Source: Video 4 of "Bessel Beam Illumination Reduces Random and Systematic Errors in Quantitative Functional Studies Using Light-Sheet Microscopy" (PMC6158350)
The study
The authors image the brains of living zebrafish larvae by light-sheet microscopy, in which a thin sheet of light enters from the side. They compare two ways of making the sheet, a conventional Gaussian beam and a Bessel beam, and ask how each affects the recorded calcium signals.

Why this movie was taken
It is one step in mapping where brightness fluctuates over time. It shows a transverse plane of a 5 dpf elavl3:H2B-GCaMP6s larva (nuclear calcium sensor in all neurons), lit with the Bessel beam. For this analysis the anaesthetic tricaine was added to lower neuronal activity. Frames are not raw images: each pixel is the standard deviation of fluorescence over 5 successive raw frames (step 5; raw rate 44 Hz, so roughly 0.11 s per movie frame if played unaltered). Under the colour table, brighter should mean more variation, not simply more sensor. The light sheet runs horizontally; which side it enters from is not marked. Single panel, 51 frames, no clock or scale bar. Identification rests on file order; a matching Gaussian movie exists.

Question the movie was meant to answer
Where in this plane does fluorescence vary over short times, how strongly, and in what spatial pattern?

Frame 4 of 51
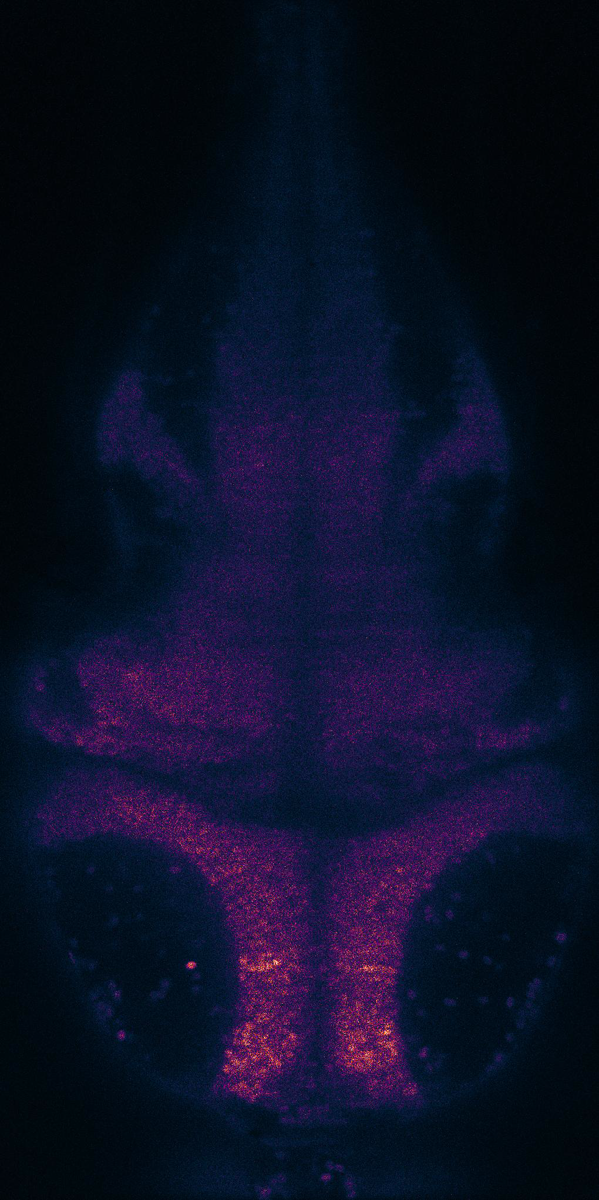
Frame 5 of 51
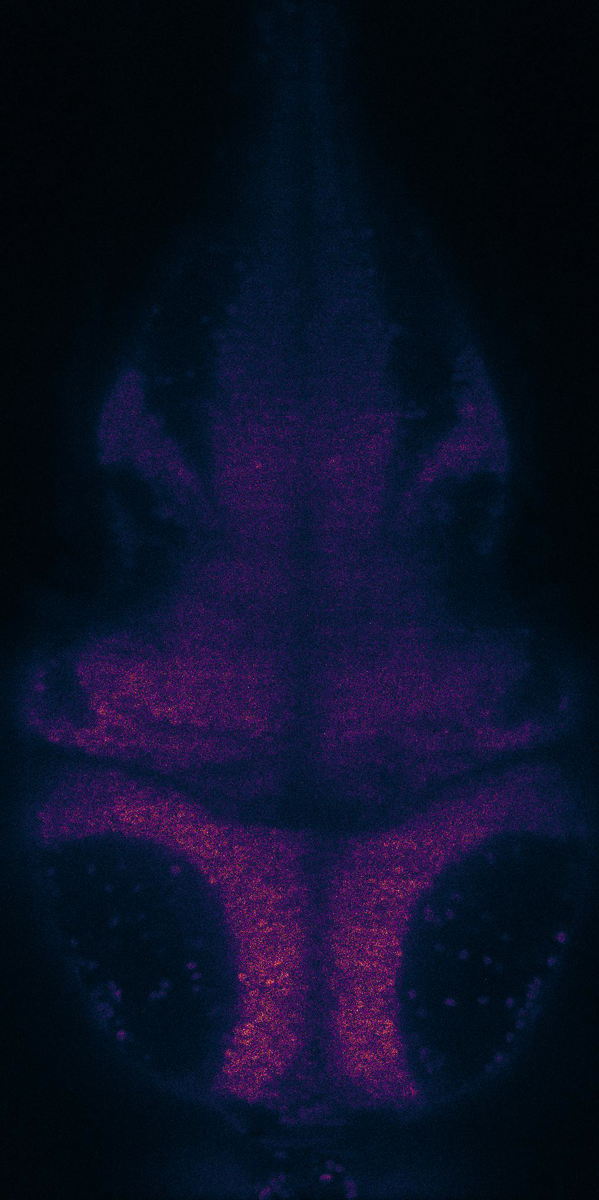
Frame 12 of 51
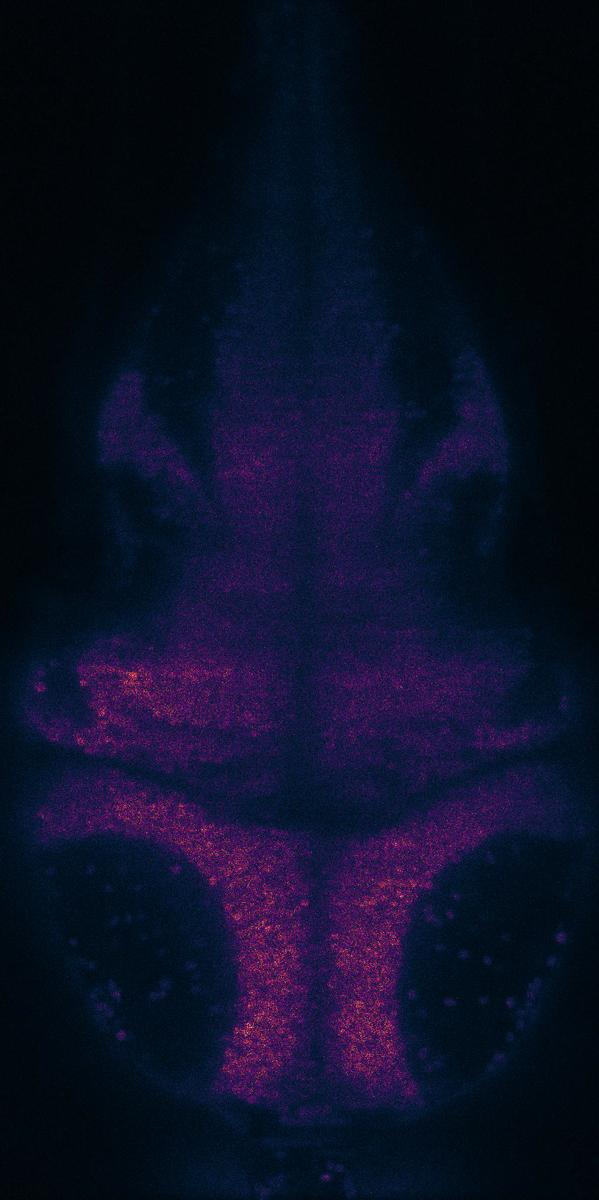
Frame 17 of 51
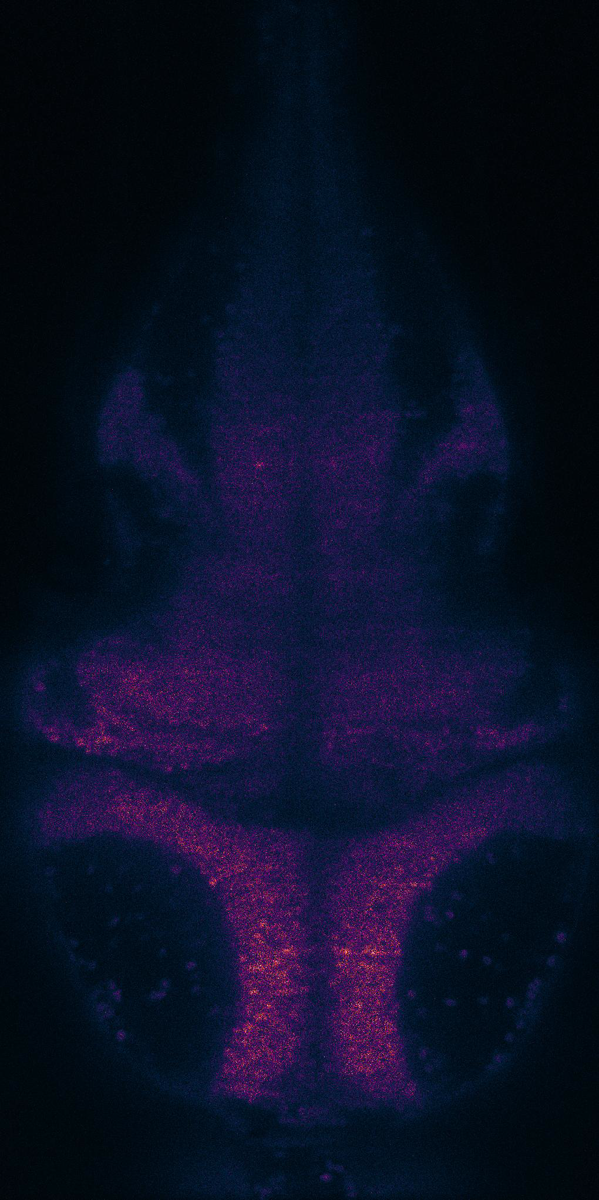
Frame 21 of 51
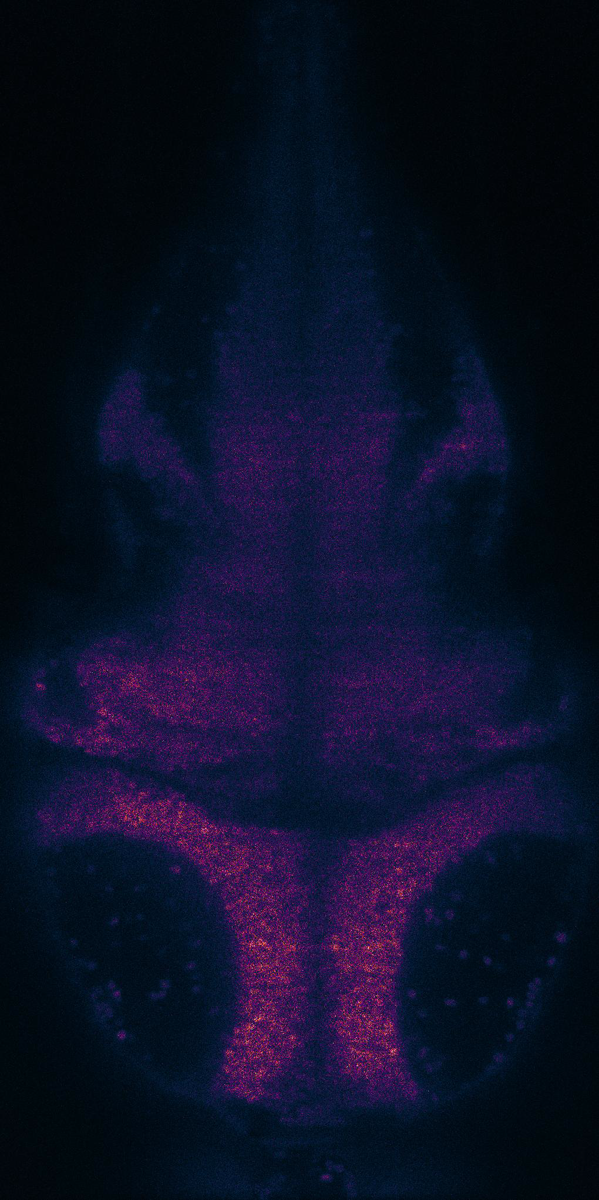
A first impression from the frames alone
One isolated nucleus brightens many times more than the rows sharing its light path. Frames: this nucleus flares repeatedly (4, 11, 15, 18, 19, 36–38, 45, 47, 49), while a group of neuropil nuclei slightly farther forward never does so obviously. Earlier notes put its rises at 40–80%, against a few percent in the rows, and report rises from its usual level. Simple shadowing should mostly dim it. Inference: it may sit close behind the passing cell, where light is focused, or usually lie in a static shadow or at the edge of the sheet, so that a deflection brings light onto it. Bessel side lobes could add to this. Isolated nuclei near vessels could then give the most convincing false calcium transients.

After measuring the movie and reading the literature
A passing blood cell makes one neuron flash
One neuron in an anaesthetised fish brain flashes up to about 50% brighter for about a tenth of a second, most probably because blood cells upstream redirect the imaging light onto it rather than because it is active.

The flashing nucleus is real: 13 of 51 SD frames and 14 flares in the raw Bessel movie, mean +55% after background subtraction, falling in about 70 ms. Neighbouring periventricular bands change by a few percent. It is one nucleus in one larva.

What limits the case comes first. There are no axial steps, reversed illumination or calcium-insensitive label, so the optical mechanism is untested. Only 6 of 14 Bessel flares have a tracked blood cell, at the edge of chance (95th percentile 6). In the reverse direction 6 of 7 passages have a flare, and in Gaussian the link is clear: 7 of 7 passages and 8 of 10 flares (chance 2.3). Blood-cell signal at the nucleus's own row correlates with its brightness at r~0.5 in both beams, beyond every circular shift.

It is very unlikely to be neural activity: the fall is far faster than nuclear GCaMP3 (about 2 s), the fish is in tricaine, and other nuclei along the beam change at the same moments. That change is confined to the row. In Bessel 3 of 4 other same-row nuclei dim by 3-7% and none brightens; off the row 1 of 39 dims beyond z -2. In Gaussian 2 of 5 brighten, 2 dim, 1 is unclear; off the row 0 of 38 pass |z|>2. In Bessel, flares without a tracked cell change the three dimming nuclei in the same direction as those with one, which suggests, but does not show, unseen cells out of focus.

So the first reader was right that this nucleus brightens while its row hardly changes under Bessel light, but a neighbour 11 px off also flares and in Gaussian it is not alone. A bright line with dark flanks in Gaussian favours redirection of light over pure absorption. Dimming of the upstream nucleus does not fit simple focusing. The static-shadow idea is weakened by the nucleus's high baseline; the edge-of-sheet idea remains open.

The paper names blood-cell flicker and spurious excitation. Opening Fig. S3 shows that its Bessel map already contains a blob matching this nucleus, so it is counted there as flicker, though not described; Fig. S4 draws only a shadow that recovers. Bright stripes and blood-flow flicker mistakable for activity are reported elsewhere (PMC6376877), shadows in PMC3620503. What remains is a description: a positive, transient-like residual flare in one nucleus, with opposite signs on its row. Useful as a caution, ordinary in kind.

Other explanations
1. Calcium activity (~2%): ~70 ms fall against ~2 s half-decay for nuclear GCaMP3 (a different sensor); tricaine; row-confined simultaneous changes.
2. Usual static shadow relieved by the cell (~10%): for, fits rises from baseline. Against, baseline is highest of listed isolated left nuclei in Bessel (85) and second in Gaussian (100 v. 119); Gaussian row 7-11% brighter than surroundings. Expression unknown; Bessel row only 5-6% brighter.
3. Axially off-centre nucleus, sheet deflected onto it (~40%, can be part of the main explanation): for, mixed signs along a row and between rows. No z data.
4. Mechanical push (~5%): lateral centroid shift <0.5 px and same-row changes argue against; axial push untested.
5. Bright blood cell next to the nucleus in detection (~3%): none seen; cannot change other row nuclei.
6. Laser flicker, drift, splice (<1%): effect confined to row, mixed sign, no duplicates.

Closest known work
Nearest: PMC6158350 (source, read): same movies, cause named, nucleus segmented as flicker in S3i/j. Left as new: its amplitude, sign and time course, and opposite signs along one Bessel row.
PMC6376877 (passages read): bright and dark striping in zebrafish GCaMP6s; blood-flow stripes mistakable for activity. Differs: multi-beam, no single-nucleus or Bessel analysis in the passages read.
PMC3620503 (passages read): blood-cell flicker bands, attributed to shadows; neurons removed by hand. Differs: no brightening.
PMC4244806 (passages read): kinetics only.
PMC6141597, PMC6325532, PMC6168557: openings only; stripe reduction. PMC7375249: opening only, optically manipulated red cells as switches. Red cells acting as lenses is general knowledge; no paper on it was opened.

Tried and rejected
Withdrawn: that the paper's area measure misses this nucleus (S3i/j shows it). Narrowed: that same-row Gaussian nuclei brighten; only 2 of 5 do, 2 dim; x=462-463 is 10-11 px off the row and is no longer counted (Gaussian +17%, Bessel -3.7%). Single-row strict blood-cell detection matched 3/14 Bessel flares; tracks matched 6/14. Row-aligned all-pixel average mixes signs. Video 5: 6 isolated candidates, none comparable. No flare-versus-distance plot: too few nuclei. Pixel size not found in the passages read.

